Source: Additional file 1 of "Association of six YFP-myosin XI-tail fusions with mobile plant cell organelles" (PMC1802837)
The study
The authors replace the motor domain of six Arabidopsis class XI myosins with yellow fluorescent protein (YFP), express these YFP-tail fusions transiently in plant cells, and ask what the fusions label and how the labelled structures behave. They also make fluorescent markers for known organelles to compare with them.

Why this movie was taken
It documents one of those markers, with no myosin fusion present. Onion cells were bombarded with DNA-coated tungsten particles carrying YFP::catalase2, and imaged live by confocal microscopy 24 h later. Catalase 2 is an Arabidopsis peroxisomal enzyme with a C-terminal peroxisome targeting signal, so the fusion was made to mark peroxisomes. Single panel: yellow is the YFP signal on a black background; no other structure is stained. The movie plays at 20 times real speed. The interval between frames and the image scale are not given, and no clock or scale bar is visible in the frames supplied.

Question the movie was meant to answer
Where does the YFP::catalase2 signal appear in these cells, and what, if anything, does it do over time?

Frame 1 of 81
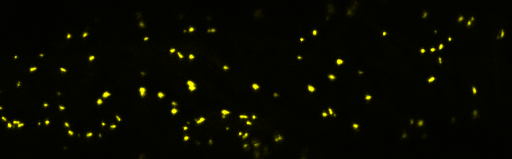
The YFP::catalase2 has collected in scattered, discrete bodies, as expected if this onion epidermal cell is importing it into peroxisomes. Catalase breaks down the hydrogen peroxide made by peroxisomal oxidases. It is made in the cytosol, and from other work its import probably uses the receptor PEX5. How PEX5 recognises it is debated, since Arabidopsis catalase 2 still reaches peroxisomes without its last 18 residues (PMC9305541). Only a very faint signal marks bands of cytoplasm between the bodies, so 24 h after bombardment little fusion protein probably remains unimported; autofluorescence could add to this haze. No second peroxisomal marker is present, so the identification rests on the enzyme's known location and the punctate pattern.

In such cells a huge vacuole presses the cytoplasm into a thin cortical layer and strands, where peroxisomes are known to travel along actin, driven largely by class XI myosins. Here the native motors are undisturbed by any tail fusion, so the movie can show how normal peroxisomes behave, for comparison with myosin-tail-labelled structures.

Most peroxisomes lie singly, but some form short rows or curved files, probably following cytoplasmic strands or actin bundles. Elongated and double bodies could be touching neighbours, dividing peroxisomes, or organelles that moved during the scan. The dimmer ones probably sit out of focus or hold less fusion protein. One frame cannot show which are moving.

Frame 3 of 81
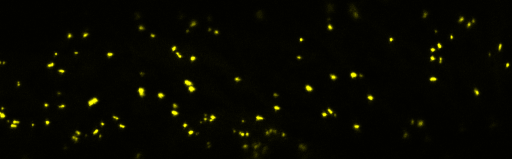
Some peroxisomes are now travelling directionally while others stay almost in place, so this is selective transport rather than specimen drift or bulk flow of the whole cytoplasm. A loose group of about four on the left and several in the lower centre advance rightward over both steps, some covering many body lengths, while close neighbours barely shift. Such sustained runs point to active transport rather than diffusion, probably class XI myosin moving them along actin or cytoplasm carried along bundles. The nearly stationary ones may be tethered or off active tracks. Speeds cannot be given without a scale or frame interval.

Step lengths vary: one bright lower-central peroxisome moves farther in the second step, whereas another above it slows. A few move against the main direction, suggesting oppositely oriented tracks. The cluster ahead of the lower-central mover advances and dims, probably leaving the focal plane rather than losing catalase. One central double body resolves into two, favouring touching peroxisomes, while a pair to its left closes up; contact alone does not show fusion.

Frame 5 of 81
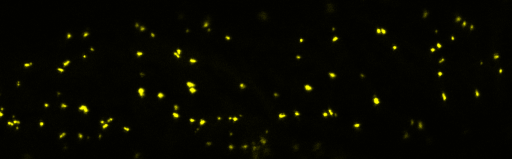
Peroxisomes keep travelling along separate local routes, stopping and starting independently. An elongated one overtakes an almost stationary neighbour, with a longer second step, while a bright one nearby slows. Such independent behaviour favours individual motor engagement, probably by class XI myosin on actin, though local cytoplasmic streaming could contribute.

Routes also differ in direction. Among the peroxisomes toward the right, two run downward one behind the other, as if sharing a curved track, while the pair above them hardly moves. In the lower left, two elongated peroxisomes approach from opposite sides and gather beside a third.

The largest body travels against the main direction, then nearly stops while bending from a rod into a chevron, probably a few attached peroxisomes rearranging, although one deformable organelle is possible. A blurred upper pair brightens and sharpens as it advances, supporting the earlier view that dimness often reflects focus rather than catalase content.

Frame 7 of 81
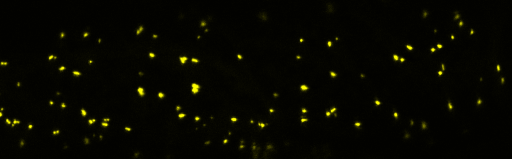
Peroxisome transport continues, and contacting bodies come apart as individual members move on. The large right-of-centre body resolves into two; one stays almost in place while the other leaves at an increasing pace. That body had formed only shortly before, when a running peroxisome reached a resting one, so this is an encounter that ends and not a division. The chevron-shaped body also appears to release a part that meets a small neighbour, favouring attached peroxisomes over one deformable organelle, although here the final stage of division cannot be excluded. These separations probably occur when only one partner is being moved along actin.

Along the lower centre, several peroxisomes advance as a file, suggesting a shared bundle or streaming strand. A bright one and a small one ahead of it both take longer second steps, while another behind them lags, so the route does not impose one speed. Farther ahead, an elongated peroxisome catches its neighbour, then slows beside it.

Elsewhere, a central trio folds into a tight cluster and a large pair closes up without visibly fusing, while several peroxisomes on the lower left move against the main direction.

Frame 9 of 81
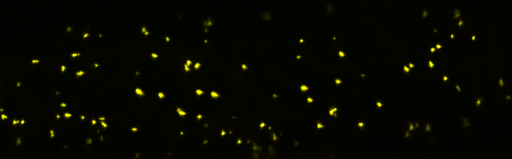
The peroxisomes keep making and breaking contacts, and the large central pair that closed up earlier now swings round and separates. One partner moves off while the other stays near its place, so this contact was not fusion. The folded trio above it also loosens. Both probably reflect unequal pulling by myosin along actin, or shear from local streaming.

Contact can also persist in transit: two doublets on the left run rightward without coming apart. In the lower left, another peroxisome moves the opposite way with a longer second step.

Toward the right, a thin peroxisome passes a brighter, stationary one, which then sets off along a similar route. This suggests a shared track on which each organelle engages separately. Two stacked neighbours just right of centre also part, one obliquely up and one down, while a nearby pair scarcely moves. A bright peroxisome farther right apparently dims as it travels, again probably leaving focus.

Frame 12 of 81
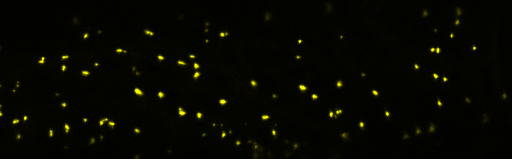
The peroxisomes are repeatedly switching from waiting to running. The central partner that stayed behind now sets off too, with lengthening steps, close to the path of the one that left, which is also speeding up. Toward the right, the pair that had run down from the upper right has slowed; one member then leaves with increasingly long steps while its companion soon settles. These staggered starts probably reflect recruitment of active myosins or capture by an actin bundle, although entry into a faster cytoplasmic stream would look similar.

Along the upper left, peroxisomes keep passing rightward in file, and newcomers follow, so this route outlasts individual passengers and is probably a stable bundle or strand. Right of centre, a bright peroxisome runs obliquely past a dim one that hardly moves, arguing against uniform flow there.

The central trio rearranges as another peroxisome arrives: one member backs away and two stack. Below it, a small peroxisome runs up to a stationary one until they are no longer resolved; this could be contact or overlap rather than fusion.

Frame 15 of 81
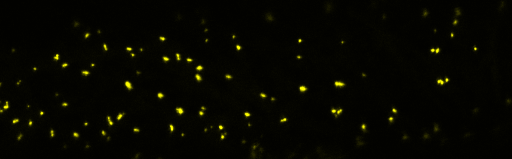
Peroxisomes are now repeatedly running up to resting neighbours and stopping there, so stops cluster where others already wait. Right of centre, one waits, then accelerates into a bright peroxisome until they look like a single long body; farther right, another joins a slow pair with lengthening steps, and a third halts beside a creeping neighbour. The resting peroxisomes probably mark tethering sites or actin crossings where myosin-driven runs end, though crowding in a slow pocket of cytoplasm could do the same. Contact is no evidence of fusion.

On the upper left, a travelling doublet splits: the leader dashes ahead past an upright double body while its partner lags. Just ahead, a member of the central cluster leaves with lengthening steps along a similar path, again suggesting a shared track.

A large peroxisome body left of centre, a different one from the earlier chevron, had hardly moved since the start; it now pivots nearly in place, then moves against the main direction, probably after engaging an oppositely oriented filament. Upper-right peroxisomes barely shift, ruling out specimen drift.

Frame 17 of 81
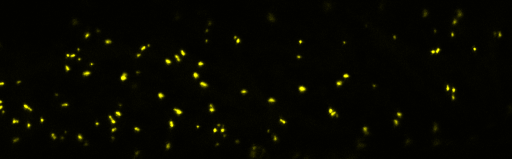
The peroxisomes continue to exchange partners through brief contacts. The long body right of centre swings upright and then resolves into two, so its members had docked without fusing. One stays near the meeting place while the other edges away, probably because only one is being pulled by myosin along actin.

Other peroxisomes are arriving. One runs into the central cluster with a longer second step and lines up beside a slowly moving doublet, strengthening the idea that runs often end among slow neighbours. Two peroxisomes farther right close into a single elongated body, again through contact or overlap.

Below centre, a bright peroxisome runs obliquely past a smaller companion that takes shorter steps along a flatter path. Such crossing routes and unequal speeds suggest separate tracks more than one uniform stream. The largest body, by contrast, pivots again and nearly halts, so its reversed run was short, perhaps because its attachment was lost or opposed.

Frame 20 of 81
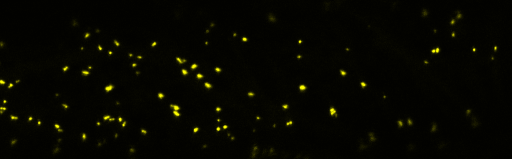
The peroxisomes continue to dock, wait and leave singly. The pair right of centre swings level and opens slightly, then one partner leaves in a long step while the other barely moves. Near the top centre, a small and a large peroxisome merge visually for a while, then resolve again as the larger one leaves. Abrupt departure beside a resting partner fits myosin engaging only one organelle better than a current carrying both.

Stopping is just as local. A small peroxisome toward the right makes two long runs, then nearly halts close to a resting pair, again suggesting a tethering site or track crossing. A bright one below centre also slows after two long steps, but with no neighbour at its stop, so docking is not required for slowing.

The largest body resumes its travel against the main direction, so the earlier stop was a pause. The trio farthest right moves obliquely downward and blurs, probably following a strand out of focus.

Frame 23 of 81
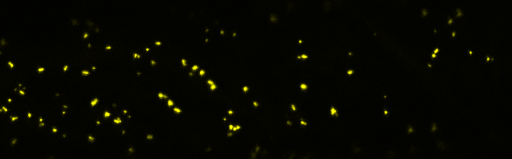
Peroxisomes are lining up along shared routes while single ones run between them. In the centre, one slides obliquely past two nearly stationary neighbours, then takes shorter steps until it docks against a third, and the pair pivots together. Just below, one member of a stacked pair backs off, so three peroxisomes form an oblique row roughly parallel to the file above. The two rows probably follow similarly oriented actin bundles or cytoplasmic strands, although actin is not labelled.

Lower still, a lone peroxisome catches a slowly advancing pair and joins it in a row of three, so a run can also end against a moving group, not only at fixed sites.

Elsewhere, a bright peroxisome near the top keeps taking long, nearly even steps until it reaches a small resting one, as sustained myosin-driven transport would produce. Another toward the right makes one long step, then creeps past a motionless neighbour. The largest body continues its reverse run with shortening steps, perhaps because motor engagement is weakening or resistance increasing.

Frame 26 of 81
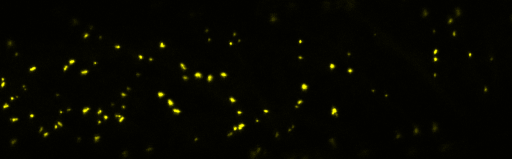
The central row of peroxisomes is dispersing along diverging paths, so its alignment was temporary. The leading member of its doublet pulls away obliquely downward with lengthening steps while its partner stays nearly in place. A peroxisome behind them accelerates past that partner on a flatter course. The parallel row below barely moves, which argues against one current sweeping this region. Separate engagement by myosin on differently oriented actin bundles fits best, though neither is labelled.

A bright peroxisome ahead does the opposite, taking one long step and then progressively shorter ones with no neighbour at its stop, so slowing need not involve contact. Right of centre, one leaves a small resting companion and keeps an almost even pace toward another resting peroxisome, as sustained motor transport would. On the upper left, one runs up to a stationary neighbour and slides past it, so contact does not always end a run. On the lower left, an elongated body moving against the main direction slows almost to a halt.

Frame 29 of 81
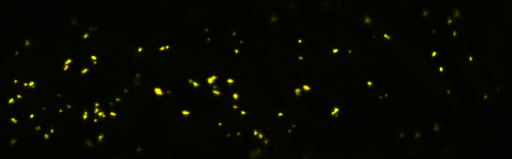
Peroxisomes are now following one another along a single oblique route through the centre. A dim one leads, with shortening steps, and slows between two peroxisomes just ahead. An elongated one starts slowly behind it, then lengthens its steps along nearly the same path, and another accelerates in from the upper left. They pass close to bright peroxisomes that move much less, so an actin bundle used by separately engaged, myosin-driven organelles fits better than a broad current, although a narrow stream is possible. One bright bystander then joins its neighbour, perhaps dragged along.

The row below, nearly static before, breaks up: its middle member backs into the rear one until they are unresolved, and the front one leaves the other way, probably reflecting opposing tracks. Below centre, a tight clump opens into an advancing file of three, so its members were only in contact.

Toward the upper right, a blurred body resolves into two as one runs ahead and sharpens, probably rising into focus.

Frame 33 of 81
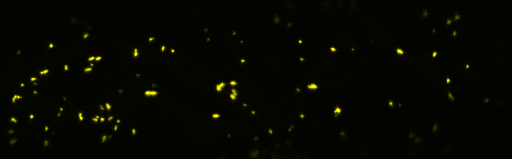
Peroxisomes are again using the same route one after another, most clearly toward the upper right. There a very faint, straight band of signal lies along their path, visible even where no peroxisome is passing, so the route is probably a narrow cytoplasmic strand holding a little unimported fusion protein. A leader takes long, nearly even oblique steps, overtaking a creeping neighbour and passing a stationary one before it dims. The blurred body left behind earlier sharpens and follows almost the same path in shorter steps. Shared course but unequal pace fits separate myosin-driven organelles on actin within the strand, though uneven flow inside it remains possible.

On the upper left, a contacting pair splits: one member runs on and slows beside a resting peroxisome while its former partner stays put. Behind it, others now form a curved file, probably along a shared strand.

Toward the centre, the elongated peroxisome and a dim follower continue down the oblique route, while the adjacent bright cluster shifts and folds. The large body formed when two members of the lower central row met now creeps against the main direction and straightens into a beaded row, as attached but unfused peroxisomes would, perhaps stretched between unequal pulls. The small file of three below centre blurs away, probably out of focus.

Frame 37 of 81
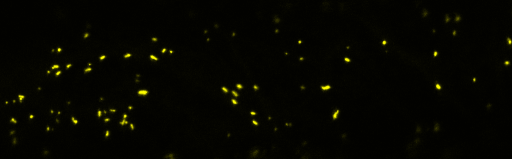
A crowded group of peroxisomes at the lower left is now circulating around a small loop. Those along its bottom advance rightward, those on its right climb, and the bright rod at its top moves left, then down, turning upright as it goes. Differing distances suggest separate organelles carried by myosins on curved or oppositely oriented actin bundles, but this coordinated turning makes a local eddy of streaming cytoplasm more plausible here than in earlier scenes.

On the upper left, two peroxisomes briefly overlap, then one runs far ahead while the other creeps. Farther along, an upright doublet tips into the direction of travel and accelerates without coming apart, as expected if a motor or current takes hold.

The central cluster opens: one member leaves obliquely downward with lengthening steps, converging with a peroxisome advancing steadily from below. The largest body, still moving in reverse, shortens and thickens, so its beaded row probably folded or overlapped rather than fused.

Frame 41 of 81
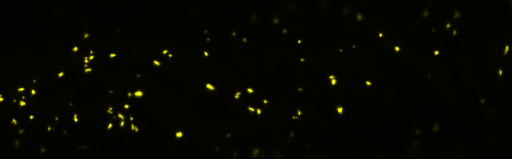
Peroxisomes are feeding again into the central oblique route. A bright elongated one comes down from the upper left with gradually shortening steps. In the cluster ahead, the lower member leaves first, then slows. The left member at first creeps, then docks beneath a companion and runs on with lengthening steps until it nearly reaches that leader. Their upper neighbour barely moves until the last step, so individual myosin engagement on a shared actin bundle still fits better than a broad current. The companion left behind pivots and shows two lobes, either a touching pair or a constricted, possibly dividing peroxisome.

Contacts are also reversible. Right of centre, a long body opens into two; the rear member then catches up and the pair swings upright, so partners can part and re-dock. On the upper left, several peroxisomes run up to a nearly stationary one and bunch into a column, suggesting a tethering site or track crossing. The largest body has almost stopped its reverse run. Below, a blurred peroxisome sharpens while a small companion joins it, probably on rising into focus.

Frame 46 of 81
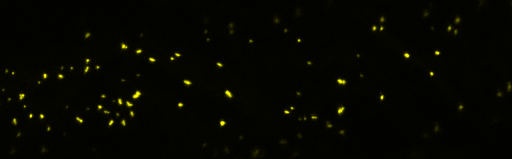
Peroxisome contacts can end in departures along opposing routes. Below and left of centre, the brightest body resolves into two unequal peroxisomes: the larger runs rightward with lengthening steps, while the smaller backs away up and left. A small companion had joined this body shortly before, so the split is more likely the pair parting than a completed division. Myosins engaged on oppositely oriented actin bundles would explain it better than one current, although opposing streams remain possible.

In the centre, the two-lobed body left behind earlier pivots into a thin rod aligned with its travel and accelerates after the others, without visibly splitting. This fits a touching pair or an elongated peroxisome pulled from one end, and gives no evidence of division. The cluster ahead moves off to the right, rearranging as it goes.

The upper-left column loosens, releasing peroxisomes in file while its lowest member stays, so this waiting site is temporary for some. Toward the upper right, three follow almost one oblique line past a motionless neighbour; the last sharpens and speeds up, consistent with a persistent track or narrow strand.

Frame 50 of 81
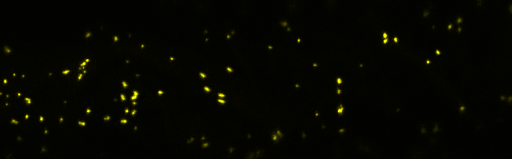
Peroxisomes are queuing on the central oblique route: runs stay fast until they near a slower predecessor. The leading elongated peroxisome takes one long step, then abruptly short ones. Two followers cover almost the same path in long, fairly even steps, and the first ends stacked beside the leader without visibly merging. Long runs beside a creeping peroxisome fit separate myosin engagement on a shared actin bundle, though a narrow stream with a slow spot is possible.

Ahead, a constricted two-lobed body accelerates along its long axis, then apparently joins the brightest peroxisome as both blur. The lobes never visibly part, so division remains unproven. The smaller peroxisome that had backed away from the brightest one keeps retreating with shortening steps.

On the upper left, arrivals refill the column into a dense file, strengthening the case for a persistent waiting site. Right of centre, a doublet swings upright and separates, another reversible contact. Toward the upper right, peroxisomes still follow the oblique line while a bright trio gathers near its start.

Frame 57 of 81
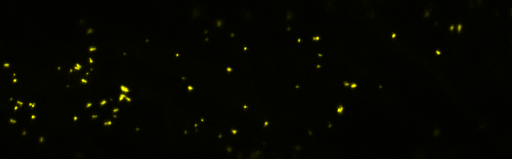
The central oblique route clears its queue and is refilled, and partners apparently change on the way. The stacked pair swings into line and separates: its leader runs ahead, while the follower behind runs up and stacks beside the member left. This new pair swings into line in turn and runs obliquely downward. Two more followers then take nearly the same path, the second, a small peroxisome, creeping at first before its steps lengthen sharply. A bright peroxisome just above stays almost still throughout, so class XI myosin engaging each organelle separately on shared actin bundles remains the likeliest cause, although a very narrow stream is possible.

Toward the upper right, the waiting trio breaks up and strings out along the oblique line in long steps, dimming as it goes, past an unmoved peroxisome. A newcomer sharpens and reaches their former starting place, so this route too outlasts its passengers.

At the lower left, the loop persists: peroxisomes on its top peel off leftward and then down, while those on its right edge climb. Its duration strengthens the eddy interpretation, although curved actin tracks are not excluded. On the upper left, the column disperses and several members regather slightly behind it, which weakens the idea of a fixed waiting site.

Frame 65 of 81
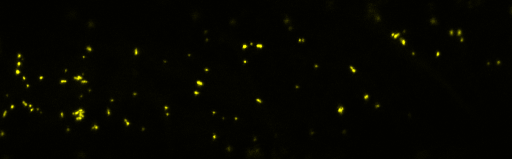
A waiting peroxisome now joins the traffic beside it: the bright one that stayed nearly still above the central oblique route abruptly sets off downward and rightward with sustained steps. Its late start, without any obvious change in its surroundings, fits release from a tether or engagement of myosin on actin. Behind it, a bright newcomer runs down from the upper left and docks against a slow neighbour. Right of centre, a pair passes a motionless bright peroxisome, opens, then halts, while another accelerates obliquely toward it.

At the lower left, the bright cluster atop the loop peels apart in sequence, moves left and down, and packs into a dense clump. The loop's right edge no longer climbs; one peroxisome there leaves outward, weakening the idea of a steady closed eddy and making changing tracks or flow more likely.

On the upper-right route, a leader runs past a stationary peroxisome and dims, and newcomers sharpen and gather at the start.

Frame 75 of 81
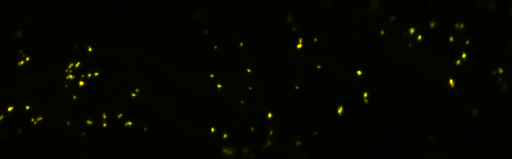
The dense peroxisome clump at the lower left is carried away almost as a unit. It sheds a rod, turns upright, then slides downward and blurs within a few frames, presumably leaving focus. Such joint travel fits a local stream or several members pulled on one bundle. With it gone, the loop no longer exists, so a stable closed eddy now looks unlikely. Above, bright peroxisomes leave the left-hand column and run to the neighbouring cluster, which crowds and then opens into separate bodies, again reversible contact.

In the upper centre, a bright peroxisome waits, then runs steeply down with lengthening steps toward the central route, while another creeps away from near it and accelerates until it docks with a resting pair. Such staggered, diverging starts favour separate myosin engagement on actin.

On the upper-right route, the first group runs on and dims, whereas the next slows and bunches. Right of centre, two peroxisomes follow one oblique line while the large bright body nearby stays put, arguing against broad flow.

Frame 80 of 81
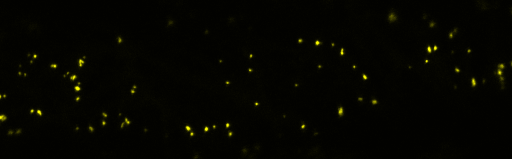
The peroxisomes are relaying along a curved route in the upper centre. A bright one leaves its partner, runs briefly and settles near a small neighbour's former place. That neighbour accelerates down the curve, and another, sharpening from above, follows the same path. The partner left behind barely moves, so separate engagement by class XI myosin on a shared actin bundle fits well, though a narrow stream is not excluded. On the central oblique route, a leader keeps a steady pace while its follower starts slowly and lengthens its steps, past a motionless bystander.

On the left, a large peroxisome slides over a slow neighbour and stops just beyond it with shortening steps, without fusing. Below centre, a blurred body travels against the main direction, sharpens and opens into several peroxisomes.

Throughout, YFP::catalase2 stays in discrete, mobile bodies, with only a very faint signal in the strands of cytoplasm they travel along, consistent with a peroxisomal marker. Sharp bodies that hardly move have also dimmed gradually in place, as photobleaching would cause, so that fading need not mean loss of catalase. The movie shows directed movement; motor and track remain inferred, because neither is labelled or inhibited.

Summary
Catalase 2, an enzyme that breaks down hydrogen peroxide, is made in the cytosol and, from other work, imported into peroxisomes; which part of it is the import signal is debated (PMC9305541). Here YFP::catalase2 sits in discrete bodies throughout frames 1–80 (the last frame is only partly scanned). These peroxisomes switch individually between waiting and directed runs; directional travel is clear by frame 3, and staggered starts by frame 12. Neighbours move in different directions or not at all, so specimen drift and uniform flow do not explain the motion. Class XI myosin moving organelles along actin is the likely cause, perhaps helped by local streaming or by movement of attached organelles, but neither protein is labelled.

Some routes outlast their passengers: the upper-left, central oblique and upper-right routes are used on and off from the first frames to about frame 80. They follow very faint, persistent bands of signal, probably strands of cytoplasm. A lower-left loop circulates near frames 33–57, then breaks up by frame 75. Peroxisomes repeatedly touch and part, with no demonstrated fusion or division. Only frame numbers can be given, because the frame interval is unknown.

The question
The YFP::catalase2 signal appears in scattered, discrete bodies throughout the movie, with only a very faint signal in cytoplasmic strands (frames 2, 24, 48 and 59). That haze is probably unimported fusion protein, which is much clearer in the authors' tobacco movie of the same fusion, though autofluorescence could contribute. The bodies move: many make directed, stop-and-go runs, while others stay nearly still. Dimming with blurring probably reflects focus; sharp stationary bodies also fade slowly, as photobleaching would cause, so neither shows loss of catalase.

The movie answers clearly where the signal is and that the bodies move. It only partly establishes peroxisomal identity, because no second marker is present, and it does not test what drives the motion. Without scale or interval, it gives no speeds.

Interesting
1. *Resting peroxisomes beside busy routes.* Some hardly move as others pass, then abruptly leave (frames 57–65). They may be tethered, perhaps to the endoplasmic reticulum, or lack engaged myosin. The behaviour is clear, the cause uncertain. Test: co-image actin and ER markers, then apply latrunculin B or express a myosin XI tail.

2. *Repeated contacts without visible fusion.* Pairs dock and separate (frames 4–7, 17, 38–45 and 50–53). In two cases the partners were seen apart before they joined, which argues against division. Contacts could be incidental crowding or allow exchange between organelles. Test: photoconvert one partner's matrix marker and look for transfer; compare contact frequency with that in simulated independent tracks.

3. *Long-lived strands beside a transient loop.* Faintly outlined strands carry peroxisomes for the whole movie, at unequal speeds, while the loop dissolves (frames 57–75). Stable actin bundles inside strands may coexist with changing tracks or flow; in root hairs, circular actin bundles turn mitochondria around (PMC3953408). I am fairly confident of the contrast, less so of its cause, since competing models include direct myosin transport, attachment to other moving organelles and passive flow (PMC13680970). Test: image actin, peroxisomes and inert tracer particles together in three dimensions.

